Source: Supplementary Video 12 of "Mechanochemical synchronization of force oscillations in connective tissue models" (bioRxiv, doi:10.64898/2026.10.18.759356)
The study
The authors embed multicellular spheroids of fibroblasts in 3D collagen gels, film them for about a day, measure how they deform the surrounding matrix, and test which signalling pathways affect their mechanical behaviour and their invasion into the gel.

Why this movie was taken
It belongs to the drug tests of the ERK pathway. Each spheroid was made from 4000 primary human breast cancer-associated fibroblasts (luminal B) and embedded in 1.2 mg/ml collagen I. Left panel ("Control"): vehicle control. Right panel ("+ERK Inhib."): 0.2 µM trametinib, which inhibits MEK1/2, the kinases that activate ERK1/2. In the paper's 24 h drug tests, compounds are added at the start of the measurement. Brightfield, equatorial plane, no fluorescence. The large dark body is the spheroid; 4 µm beads in the gel trace matrix deformation. The printed clock (h:min:s) runs from 0:00:00 to 23:56:00, about 4 min between distinct frames (estimated from the file). Scale bar 500 µm.

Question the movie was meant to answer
Does MEK/ERK inhibition change how the spheroid and the surrounding matrix behave over a day, and if so, how?

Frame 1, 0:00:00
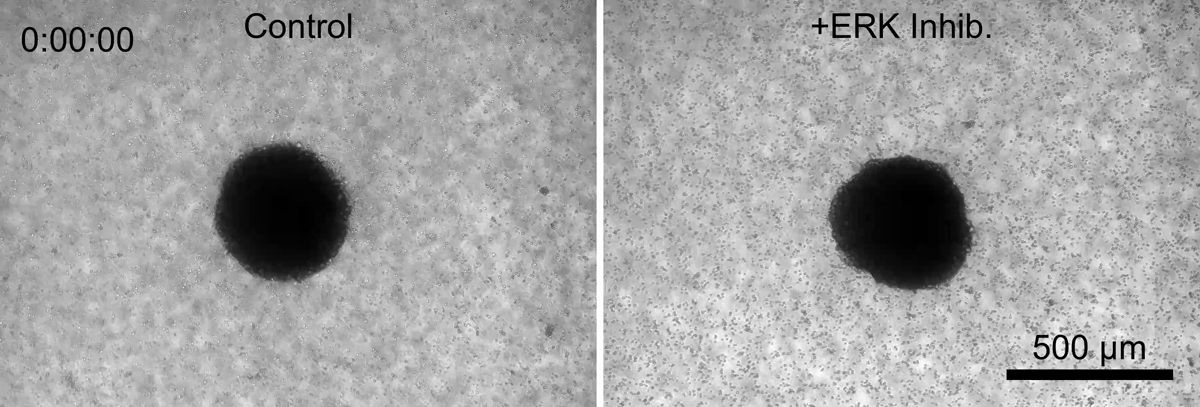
Each spheroid is a cohesive mass of about 4000 cancer-associated fibroblasts, contractile cells that normally remodel stroma. In other 3D collagen work, such cells grip fibrils through integrins and pull with actomyosin, and the pull spreads far because collagen fibres align and stiffen under tension. Surface cells can also extend protrusions along these fibres and crawl out, often helped by matrix proteases. Here the embedded beads will report the pull as they move, while the spheroid edge will report invasion. Trametinib blocks MEK1/2 and so deprives ERK1/2 of its activating phosphorylation. ERK can influence contractility, adhesion turnover, motility and protease expression, so the drug could alter traction, invasion or both, and the two need to be judged separately.

At time zero neither spheroid has visibly begun to invade. Both are compact, roughly 400 µm across and too dense to transmit light, and the control's rim is only finely roughened by surface cells, with no long protrusions or escaped cells. Beads lie scattered right up to that rim without obvious radial tracks, so the gel looks little remodelled, although a single frame cannot exclude existing tension. The treated spheroid is slightly more angular, probably from its assembly rather than from a drug just added. Bead contrast differs between gels, so only displacement over time is comparable.

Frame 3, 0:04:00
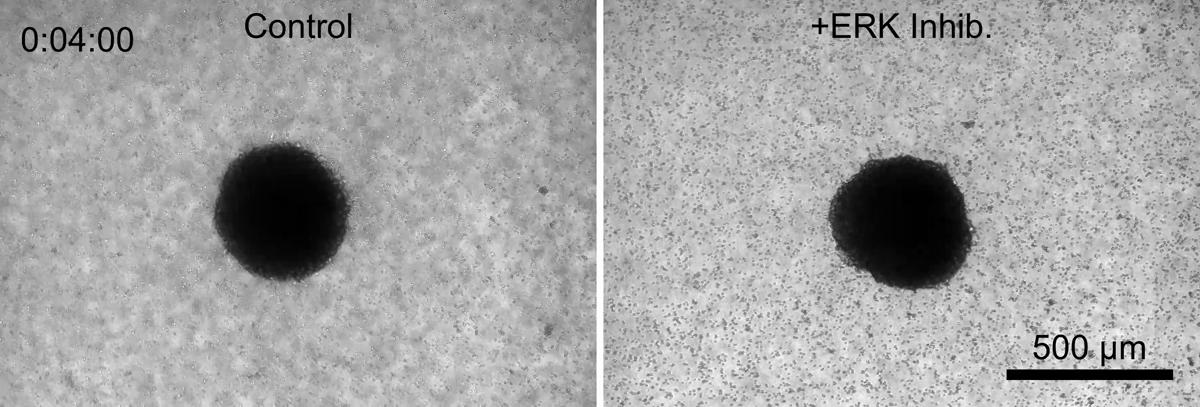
Both spheroids are probably already drawing in their gels, faintly, within the first four minutes, while neither has begun to invade. Averaged over many beads all around the cells, the gel shifts toward the control by about 1.5 µm and toward the treated spheroid by about 1 µm. The movement comes from every side and weakens with distance, as a pull from the cells predicts. A change of focus would not easily produce that pattern, although some settling of a freshly warmed gel cannot be excluded. Both outlines stay as they were, and no protrusions or escaped cells appear at either rim.

Surface fibroblasts therefore seem to have gripped the fibrils before filming began, and the collagen network passes even a weak pull outward over several hundred micrometres.

This is too short an interval to show a drug effect. Trametinib must first diffuse through the collagen and into a dense cell mass. In other cells, MEK inhibition can lower ERK phosphorylation within minutes, but changes in gene expression, adhesion and protease supply take longer. The two conditions start from a similar, slow inward pull.

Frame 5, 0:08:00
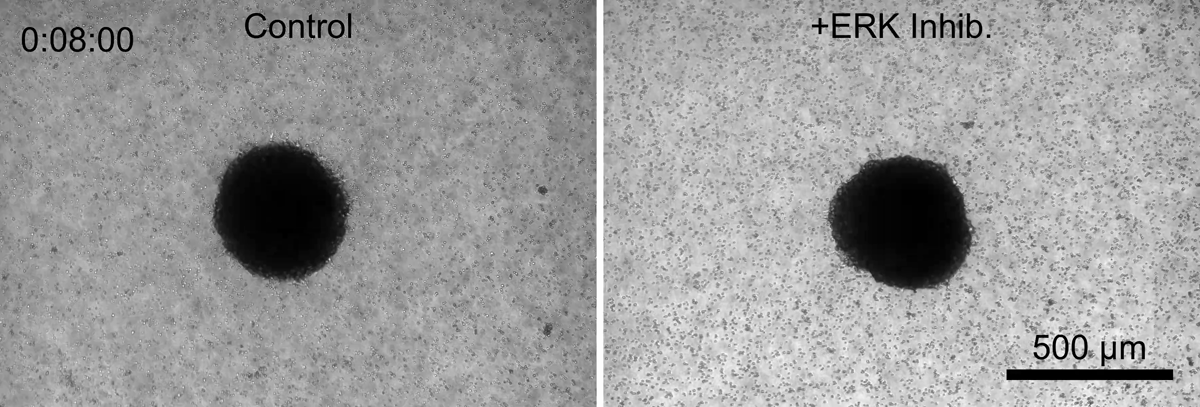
Both spheroids keep up a weak but steady pull, and neither has begun to invade. By eight minutes the gel about 450 µm from each centre has moved inward by roughly 3 µm around the control and 2 µm around the treated spheroid. The whole control field also drifts by about 4 µm, which hides this convergence when single beads are followed on one side only. The beads look darker and crisper than before, but that is a focus and illumination change, not matrix densification.

The control rim carries a few short spikes, probably early protrusions or fibrils held by surface cells, and the treated rim is just as compact. No cell has left either mass. Actomyosin tension is evidently reaching the fibres before any long protrusion is visible, so pulling does not wait for invasion.

The two gels move at comparable rates, so MEK inhibition has no visible effect yet. With the drug only just added, that is expected and says little about the need for ERK.

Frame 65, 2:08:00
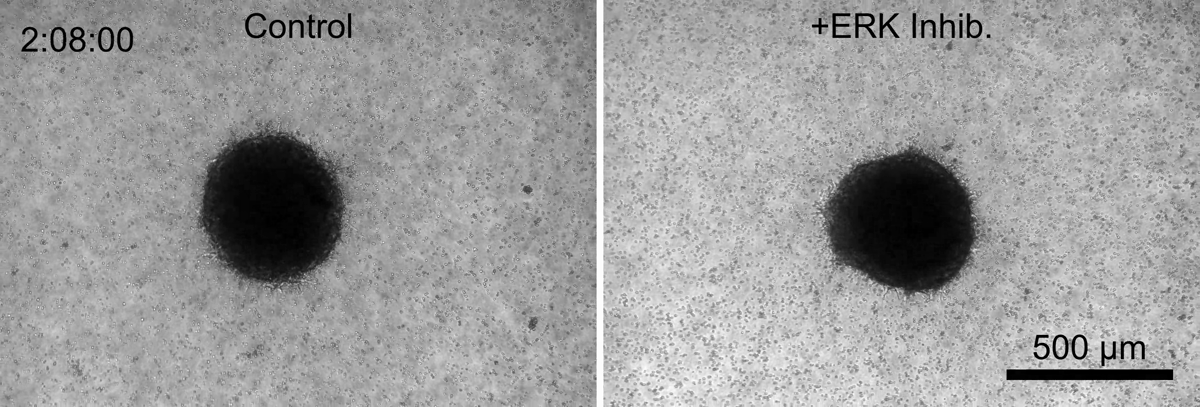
Both spheroids have pulled strongly on their collagen, so MEK inhibition has not abolished contractility. About 450 µm from each centre the gel has moved inward by roughly 75 µm around the treated spheroid and 50 µm around the control, and a piece of debris near the treated cells has come in by about 90 µm. The movement is only slightly smaller beyond 600 µm. Collagen stiffens under such a pull and carries it far, as shown for other spheroids (PMC7192581). The treated gel moves at least as far at equal distance, which gives no sign of weaker traction, though two separate gels may differ.

The manner of pulling already differs. The treated gel creeps inward smoothly, at nearly 3 µm per four minutes in the second hour. The control gel advances unevenly, and in the last four minutes it springs outward by about 4 µm on all sides at once. A whole spheroid must have eased its grip together, a first clear contraction pulse.

Both rims look broader and fuzzier, with beads gathering against the control's, which suggests locally compacted matrix plus short protrusions rather than growth. No escaped cells are clear, so traction is preceding invasion.

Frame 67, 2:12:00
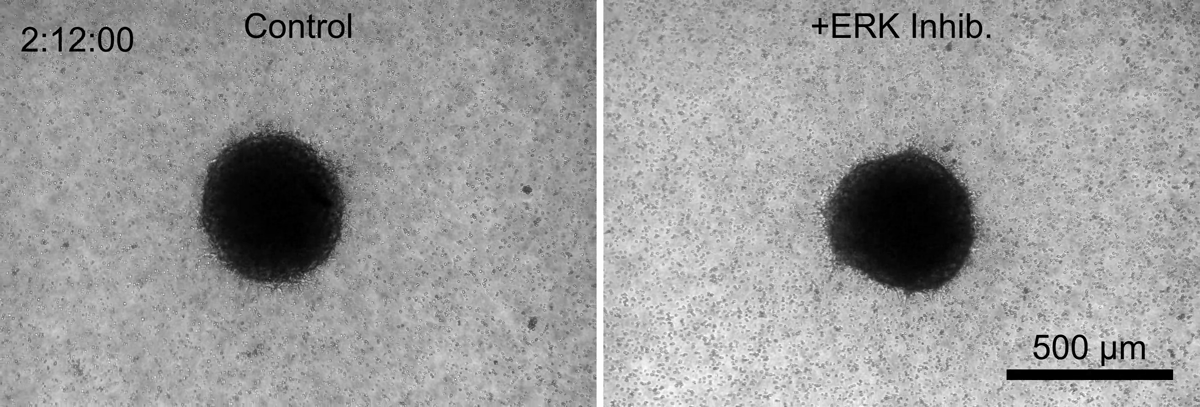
The control fibroblasts are pulling their gel back in after the sudden outward slip of the previous four minutes. The collagen around them moves inward again by about 2 µm, roughly half of what it had lost. The treated spheroid shows no such cycle: its gel keeps sliding inward by nearly 3 µm, at the same rate as before. Vehicle-treated cells therefore ease and tighten together, whereas the MEK-inhibited mass pulls steadily.

The short spikes around the control keep nearly the same shape and place through the slip and recovery. They are probably anchored extensions of surface fibroblasts, or fibrils they hold taut, rather than rapidly cycling protrusions, though brightfield cannot tell these apart. Recovery without loss of the spikes also suggests that the cells briefly relaxed their tension rather than letting go of the matrix. The treated outline is unchanged, and no cell has left either mass.

One pulse is not enough to credit the difference to the drug.

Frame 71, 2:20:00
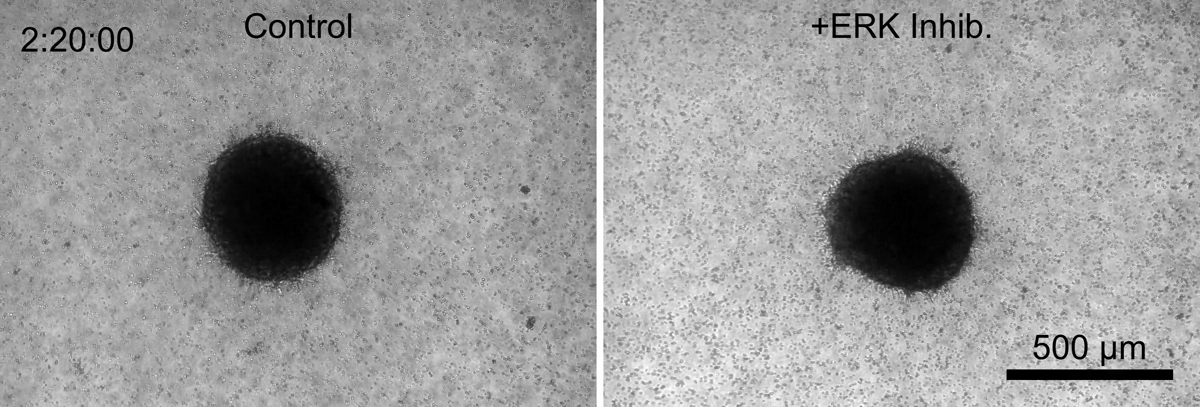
The control fibroblasts reel their collagen back in and regain all the ground lost in the recent slip. Over these eight minutes the gel moves toward them by about 6 µm, from all sides, faster in the first half than the second. Whole-field drift would carry opposite sides the same way, so this convergence is clear evidence of traction. The quick drop followed by a slower recovery is what a collective relaxation and renewed actomyosin contraction would produce, with the connected fibre network carrying both phases outward.

The control spikes persist near the same places as the gel slides inward, so surface cells are probably anchored and hauling rather than advancing. No cell escapes.

The treated spheroid pulls just as far in the same time, about 5 µm, but at an even rate that neither surges nor slips. Its fuzzy rim is unchanged. Under MEK inhibition the cells are therefore still contracting at full pace; what is missing so far is the pulse.

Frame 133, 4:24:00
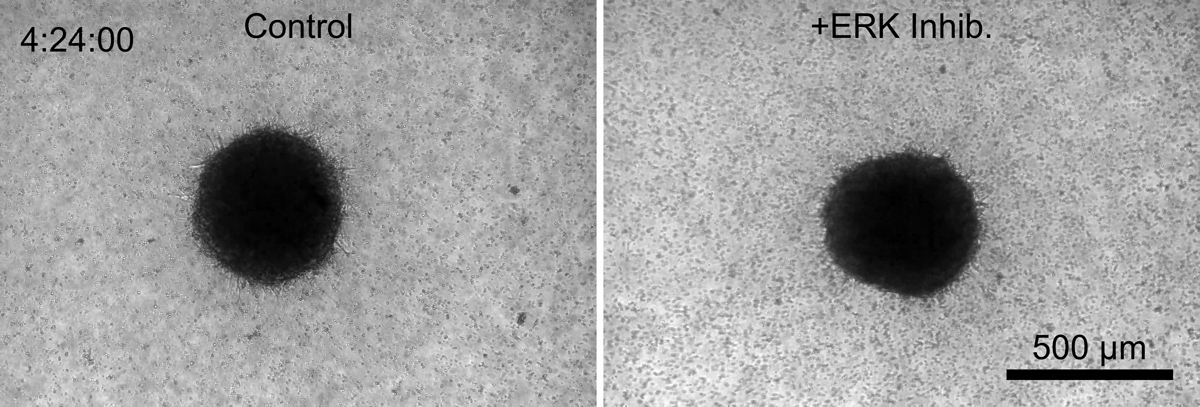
Both spheroids keep hauling collagen inward, and the MEK-inhibited one does so faster. About 450 µm from each centre the gel moves in by roughly 70 µm around the treated spheroid and 40 µm around the control in these two hours. Debris beside the treated rim is drawn in and becomes indistinguishable from the surface by about three hours. This rules out an early loss of traction under the drug in this spheroid.

The control gel does not move in steadily. It slips outward by about 1-3 µm several times, near 2:28-2:36 and again close to four hours, and then resumes its inward course, so its cells are relaxing and tightening together. The treated gel's speed begins to waver after three hours, but it never reverses. In the inhibited cells, contraction is therefore more continuous.

Each mass also looks slightly wider, by about 20-30 µm, probably from compacted collagen, beads and spreading surface cells rather than proliferation. The treated spheroid's lower shoulder rounds off, suggesting that its cells rearrange cohesively. Fine radial spikes, longer now on the control, are probably protrusions or taut fibre bundles. No cell has clearly escaped either mass.

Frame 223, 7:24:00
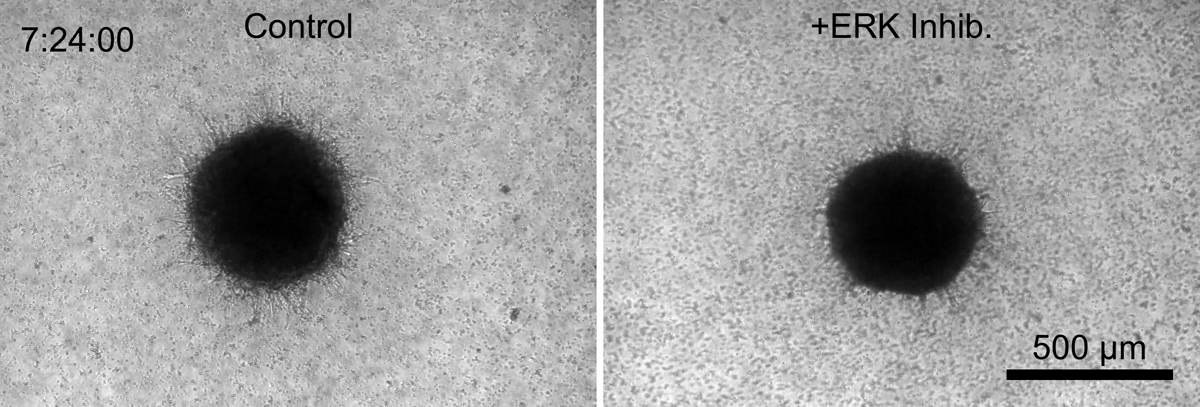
The control fibroblasts now contract in pulses and build a protrusive fringe, while the MEK-inhibited cells do little of either. The control gel repeatedly springs outward, ten times in these three hours and by up to 8 µm, on all sides within one four-minute step, then is reeled back in. Thousands of cells must be relaxing and tightening together. Collective twitching has also been reported for spheroids of luminal B breast cancer cells (PMC7192581). The treated gel slips back only three times, by less than 2 µm.

Mean traction is not lost with the pulses. The treated gel still gains about 40 µm, against 30 µm for the control, and both have slowed since the first hours, as expected when the collagen stiffens.

At the rim, control cells have built a dense radial fringe, with its longest strands reaching roughly 80 µm. Treated cells have added only sparse, mostly shorter spikes. The strands are probably protrusions extending along collagen fibres aligned by the cells' own pull. ERK promotes edge protrusion and adhesion disassembly in other cells (PMC9573968), so the inhibitor may be slowing this step, though softer focus in the treated gel could hide fine strands. No cell has clearly left either mass.

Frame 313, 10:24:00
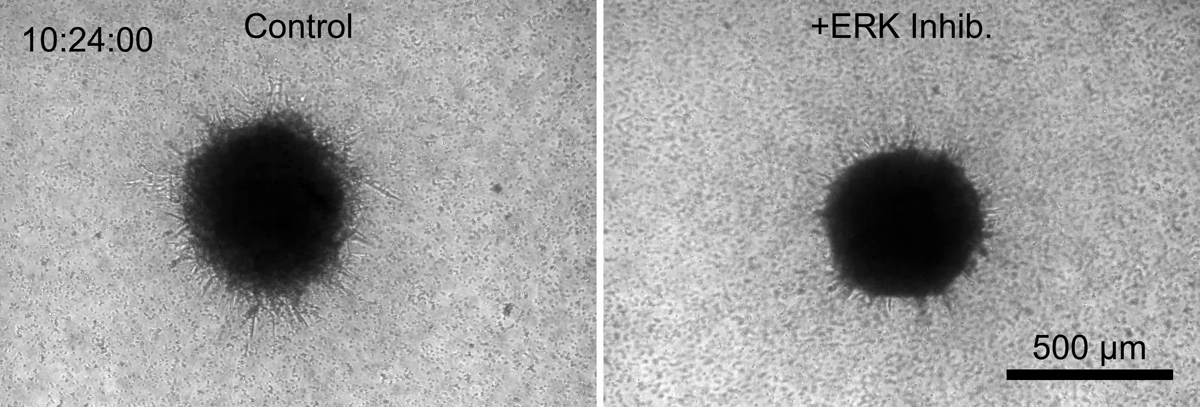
The control fibroblasts are moving from anchoring and pulling to early invasion. Their strands lengthen and thicken, the longest now reaching roughly 130-160 µm. One on the side facing the distant landmarks becomes distinct around nine hours and keeps extending. From between eight and nine hours, a lumpy, less opaque layer swells beyond the opposite dense poles, so surface cells are probably loosening and moving out, with some strands likely elongated cell bodies leading along aligned collagen. No cell has clearly detached.

The trametinib-treated cells add more short spikes, mostly under about 60 µm, and their edge stays sharp and cohesive. The gap at the rim has therefore widened, which fits MEK/ERK activity supporting protrusion growth or adhesion turnover.

Both masses still pull at similar mean rates: the gel gains about 24 µm around the control and 27 µm around the treated spheroid. The control does so in large pulses, ten outward recoils of up to 8 µm with a typical spacing near 20 minutes, whereas the treated gel slides in almost without a reversal. MEK inhibition has thus spared the steady pull while nearly silencing its rhythm, and invasion falters along with the rhythm.

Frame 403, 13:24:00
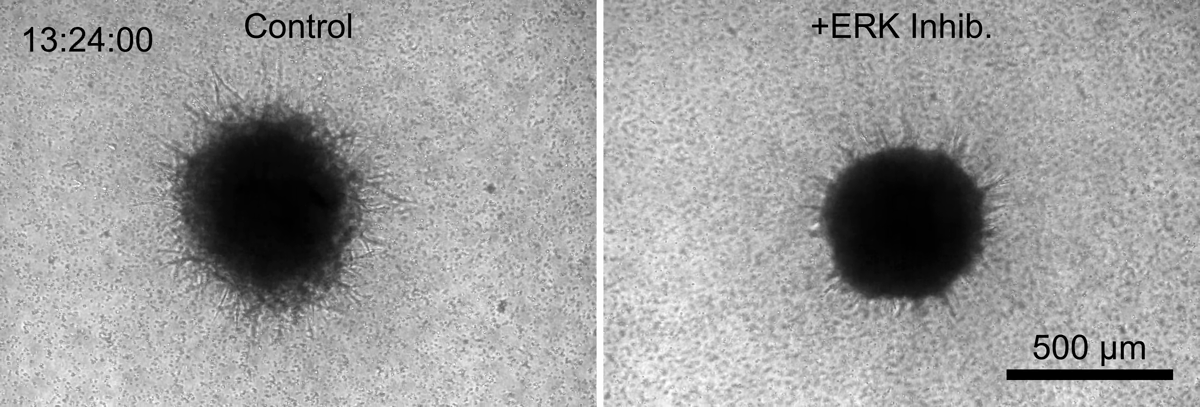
The control fibroblasts are now invading collectively around most of the spheroid. The loose, lumpy layer that began at opposite poles spreads along the flanks, blurring the boundary of the dense core, and thick, partly branching strands crowd the rim. The longest still reach only about 130-150 µm, and one long strand beyond a pole fades, by retraction or by leaving focus. Invasion is therefore advancing mainly by recruiting more surface cells, probably crawling along collagen they have already aligned. No cell has clearly detached.

Trametinib-treated fibroblasts also lengthen their spikes, a few to roughly 80-90 µm, but these stay sparse and the body keeps its sharp, cohesive edge. MEK inhibition thus seems to slow or limit protrusion rather than abolish it, and to restrain surface loosening more strongly.

Mean traction is the same in both: each gel moves inward by about 23 µm. Fading pull therefore cannot explain the weaker invasion under the inhibitor. The control still recoils outward about every 15-20 minutes, by several micrometres, while reversals in the treated gel stay below 1 µm. Rhythmic contraction and cell movement are being restrained together, which does not show that one drives the other.

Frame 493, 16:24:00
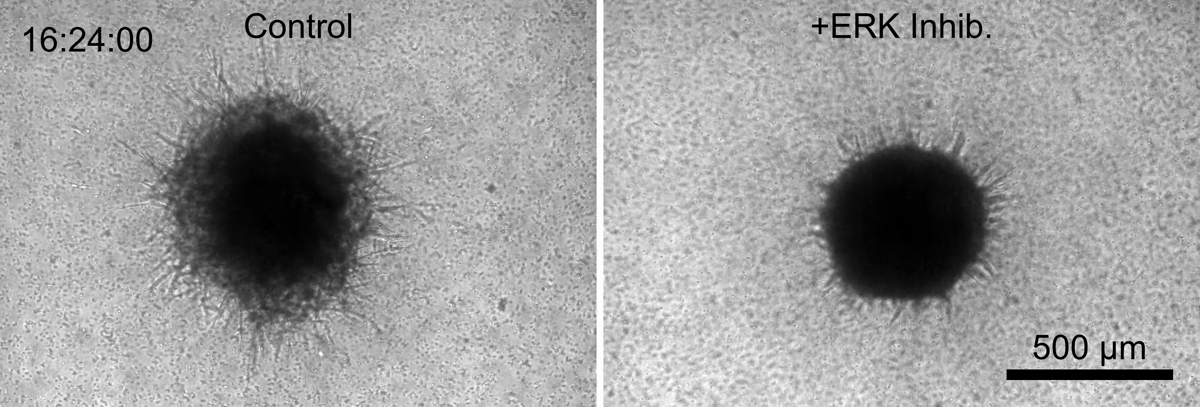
The control fibroblasts move outward as a thickening loose layer. This lumpy, translucent layer grows around the rim, most at the lower pole and on the flank away from the distant landmarks. The dense core clears a little along that flank but otherwise keeps its size, so most of the moving cells probably come from the surface rather than from deep inside. The front now advances too: strands lengthen, the longest reaching perhaps 180 µm beyond the layer, and a broad cellular tongue pushes out at the lower pole. No cell has clearly detached.

Trametinib-treated cells gain only slight spike length, and their edge stays sharp, so MEK/ERK activity seems needed mainly for efficient cell release and outward movement.

Control traction is near a plateau but not idle. Its gel gains about 10 µm by 15:44, interrupted by recoils of up to about 11 µm, and a new series of outward slips then cancels the gain. Contraction and relaxation now nearly balance, perhaps because stiffened collagen resists further pull or loosening cells hold it less firmly. The treated gel keeps creeping in without such swings, by about 17 µm, so the inhibitor has not shortened contraction.

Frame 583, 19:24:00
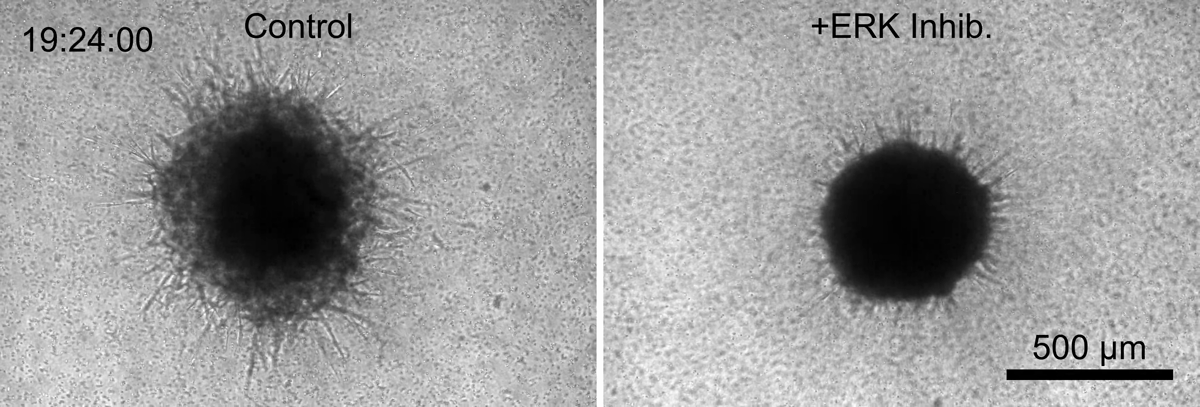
The control fibroblasts keep spreading outward as a connected sheath. Their loose layer widens by roughly 50 µm overall and grows more translucent on the flank away from the distant landmarks, while the opaque core barely changes width, so most movement seems to come from cells already loosened rather than from further core release. Strands lengthen at the upper pole, where a bright, spindle-like one becomes distinct from about 18:24. It could be an elongated cell leading along aligned collagen, or one entering focus; separation from the mass is not clear.

Trametinib-treated fibroblasts also change slowly: the body widens by about 10 µm, a small bump forms at the upper pole, and finer spikes there reach about 100 µm. Without a loose layer, this looks like limited protrusion from a cohesive mass.

Both gels still gain a little, about 12 µm inward around the control and 13 µm around the treated spheroid, and both distant control landmarks creep in by some 15 µm. The control keeps pulsing strongly, with eight recoils of up to about 9 µm, so its invading cells remain mechanically coordinated. The treated gel slips back only once, by about 1 µm. The inhibitor is still restraining pulses and cell release far more than the steady pull.

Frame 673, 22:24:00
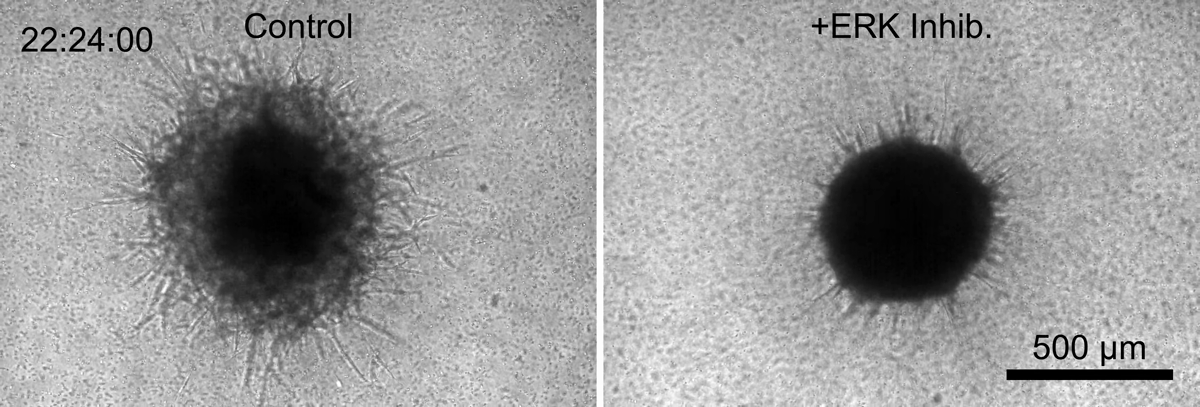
The control fibroblasts keep spreading into the collagen. Their loose sheath widens by a few tens of micrometres on both flanks, while the opaque core shrinks only slightly and tapers at the upper pole, so a few deeper cells may be loosening as well. Strands on the landmark-facing flank and lower pole lengthen, the longest now reaching roughly 200 µm or more beyond the sheath. No cell is clearly detached.

Control contraction has almost stopped gaining ground: the gel moves inward by only about 3 µm net, and the distant landmarks by less than about 10 µm. Pulses continue, eight recoils of up to 7 µm, but they become smaller and less frequent after about 21:45. Cells that have spread out along the fibres may no longer tighten together as well.

Trametinib-treated fibroblasts extend a few finer spikes, one to about 150 µm, and the body widens by only about 20 µm. Their gel still creeps inward by about 14 µm without any clear recoil. They can protrude and pull, but they form no loose layer and no pulses, which further supports MEK/ERK activity being needed for cells to release and follow.

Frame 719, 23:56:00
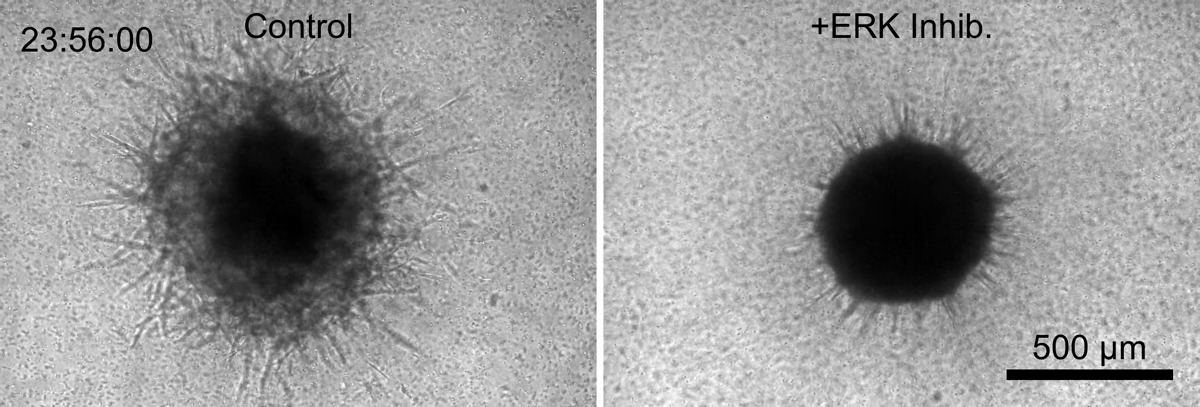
The control fibroblasts still feed the invading sheath, but their collective pulsing has nearly faded. On the side facing the distant landmarks, a dark lobe of the core gradually becomes translucent, probably as packed cells separate and move outward, although clearing by cell death cannot be excluded. Strands on both flanks lengthen by a few tens of micrometres. A short curved profile appears beyond the upper rim, but an out-of-focus connection could make it only seem detached. The surrounding gel stands almost still, apart from two recoils of about 2 and 4 µm.

The trametinib-treated mass changes little: its edge stays sharp and no loose layer forms, although short spikes, a few near 100 µm, now ring most of the rim. Its longest fine spike is no longer distinct, through retraction or defocus. Its gel still creeps inward, by about 7 µm.

Over the day, both spheroids pulled in collagen, the treated one at least as far, but only the control pulsed strongly and loosened into a broad invading sheath. MEK/ERK signalling therefore seems necessary here for collective contraction pulses and efficient invasion, but not for sustained contraction.

